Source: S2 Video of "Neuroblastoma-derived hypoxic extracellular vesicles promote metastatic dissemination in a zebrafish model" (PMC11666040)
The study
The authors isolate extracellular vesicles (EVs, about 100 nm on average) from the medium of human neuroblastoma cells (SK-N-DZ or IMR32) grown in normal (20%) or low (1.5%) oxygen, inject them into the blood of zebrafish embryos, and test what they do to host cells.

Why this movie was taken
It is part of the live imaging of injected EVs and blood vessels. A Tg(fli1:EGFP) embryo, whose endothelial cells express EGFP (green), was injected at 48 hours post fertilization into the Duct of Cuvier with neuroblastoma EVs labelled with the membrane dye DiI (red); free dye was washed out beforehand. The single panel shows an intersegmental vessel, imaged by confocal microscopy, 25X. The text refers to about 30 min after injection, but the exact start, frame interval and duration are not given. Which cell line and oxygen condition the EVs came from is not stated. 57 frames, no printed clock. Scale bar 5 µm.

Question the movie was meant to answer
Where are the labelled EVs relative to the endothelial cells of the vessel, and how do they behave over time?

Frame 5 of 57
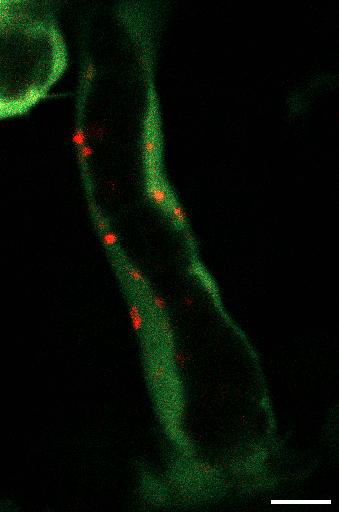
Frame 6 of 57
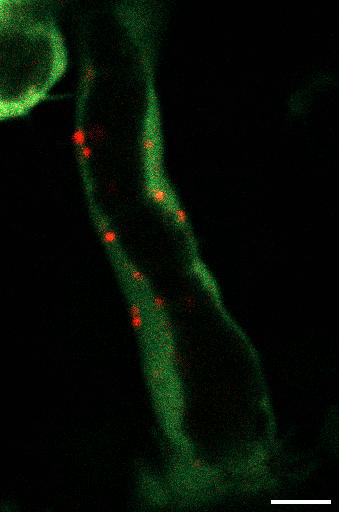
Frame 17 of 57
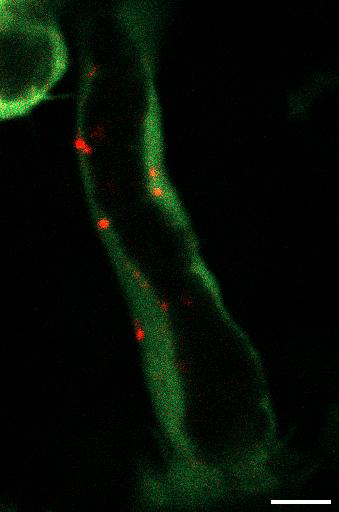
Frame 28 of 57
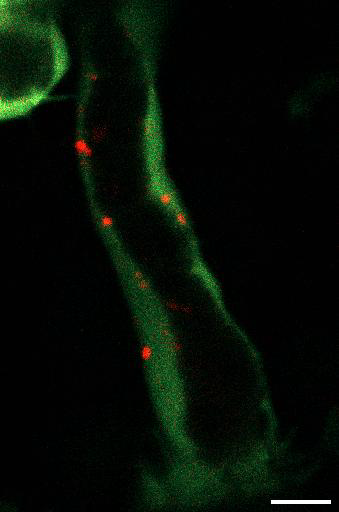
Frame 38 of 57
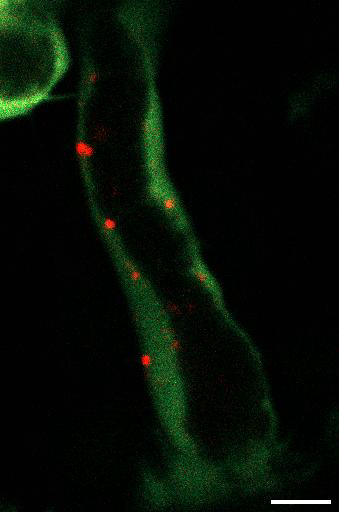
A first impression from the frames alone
The 'stationary' punctum seems to be tugged in the traveller's direction at both encounters, recoiling once and yielding once. Seen: the middle punctum holds its place in frames 1-15. When the first cargo passes or meets it, it sits about 0.5 µm further in that cargo's direction in frame 18 and is back by frame 20. When the traveller returns in the opposite direction (frames 25-28), the middle punctum shifts the other way and keeps going, about 1 µm in total by frames 31-33, then holds. The brightest pair does not make the same jump in frame 18, so shared vessel movement is a poor explanation. Known from other cells: organelles can tether to moving endosomes and hitchhike, or be pulled elastically. Inference: brief docking with force transfer, a spring-like return the first time and a broken or slipping anchor the second. The notes treat the encounters as passing or docking, but not as mechanical coupling. The rival is identity exchange: the two spots may swap roles, or their blurred signals may pull the apparent centre.

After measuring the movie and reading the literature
A resting EV spot shifts after another passes
In a zebrafish vessel wall, a nearly still spot of dye from injected tumour vesicles moved briefly half a micrometre and sprang back after another spot passed, then moved about one micrometre and stayed there on that spot's return, but two passes in one movie cannot show that the spots were physically linked.

The test that would make this a pull came out against it. M, the resting spot at the bend, does step with T, the traveller, more than shifted-time controls (p 0.036). But L2, a spot on the opposite wall, does so equally well (p 0.018). The movement is therefore confirmed and its cause open.

Fits to every raw frame show M resting within about 2 px for seventeen frames, apart from a regular pulsation. On 2 of 2 passes by T, M is displaced in T's direction. At frame 18, with T already 2.0 µm off, M jumps 0.43 µm and is back within one to two frames. The wall at those rows moved only 1.5 px, by a method that recovered a deliberately added shift. Neither overlap nor an exchange of spots can produce this at such a distance. On T's return M moves down 1.2 µm, 23-25 px behind T through frames 27-30, then slips back and keeps about 1.0 µm.

For a link: these are M's two largest out-and-back moves, the first exceeding any in three other spots, and both relax as T goes beyond about 2 µm. Against it: L2 and B make moves of 1 µm without such an encounter, around frames 15-19; M hops alone at frames 46-47; an earlier spot left M in frames 1-2 without moving it (0 of 1); T wandered 2-3 µm away in frames 1-13 without significant coupling; and no red strand stands out. Two cargoes driven separately, or riding a shifting track, are the likelier account.

The first meeting also changed the light. M lost about 22% and kept that loss, while control spots changed by +7, -10 and 0%. A dim companion of M, preferred in 7 of 13 early frames, is absent in 5 of 5 at frames 19-23. T is brighter in frames 16-22, a dim spot then parts from it, and it returns to its old value. T may have carried that companion off, which suggests contact but not force. Focus may contribute.

The paper uses this video only for internalization; Fig 3 is still images at 6 hours. The nearest opened paper, on kiss-and-run with cargo flow, covers contact and exchange. Only drag and recoil of the resting partner would be new, in one pair of spots in one movie. Many encounters, a known interval and organelle and microtubule markers would decide it.

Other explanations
1. Brief docking with mechanical drag and release, the first reader's reading (about 33%). For: 2 of 2 directions agree; relaxation as T leaves in both. A contact is also suggested by dye: M falls from 18,300±1,250 (f1-13) to 14,300±730 (f17-24), -22%; T rises from 10,600±1,360 to 13,800±2,000 (f16-22), then 9,970±510 (f26-30). Control spots change +7%, -10% and 0% over the same frames. M's dim companion is preferred by the two-spot model in 7 of 13 early frames and 0 of 5 in f19-23; a dim spot parts from T at f22-23. Against: L2 coupling; no red bridge above other frames at f18 (0.53; f20 0.53, f13 0.52; f30 0.61); 0 of 1 for the earlier departure; M also moves alone. Dye change does not itself show force, and focus may contribute.
2. Rearrangement inside an unresolved M (about 12%). For: companion near (153,188), close to the f18 position. Two-spot model is weakly preferred at f18 too (dBIC 5). Against: most of the light is at the displaced place; only 3,161 units near the old one.
3. Wall pulsation, drift or irregular timing (about 3%): wall shift 1.5 px at f18, rhythm unbroken.
4. Identity swap or overlap bias (about 2%): 23-25 px apart in the key frames. Identity through merged frames 14-15 and 25 is not certain.

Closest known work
Nearest opened: PMC9359993 (passages): kiss-and-run of Rab5 and Rab11 vesicles with sorting endosomes, with cargo flow, in C. elegans and HeLa. Same: brief contact, separation, content change. Left as new, if real: displacement and recoil of the resting partner, between EV-dye spots in fish endothelium.
PMC8186482 (passages): filamentous tethers between late endocytic organelles by EM, and kiss-and-run. No displacement in passages read.
PMC5482975 (passages): vesicles pausing at and getting round obstacles on microtubules. No pulling of a neighbour in passages read.
PMC13340931 (passages): review of endosome mechanics and motor tension.
PMC9882315, PMC6890474 (abstracts only): hitchhiking of peroxisomes/Woronin bodies on endosomes and RNA granules on lysosomes.
PMC4674899 (abstract only): endosomes stalling against an elastic tether in neurons.
PMC8384253 (abstract only): endogenous EVs in zebrafish.
All ten searches used, in the open part of PMC only.

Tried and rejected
Identity swap at f18: rejected by separation and continuous tracks. Whole-wall jump: rejected by EGFP flow with added shifts. Phase correlation at the bend gave y shifts stuck at zero, not used. First BIC comparison used unequal windows and is invalid; redone. Red bridge: not distinctive. M-T step coupling as proof of a link: rejected because L2 on the other wall couples as strongly. Burst of all spots at f16-19: pairwise step-length correlations not significant (p 0.12-0.73), though L2 and B both moved then.

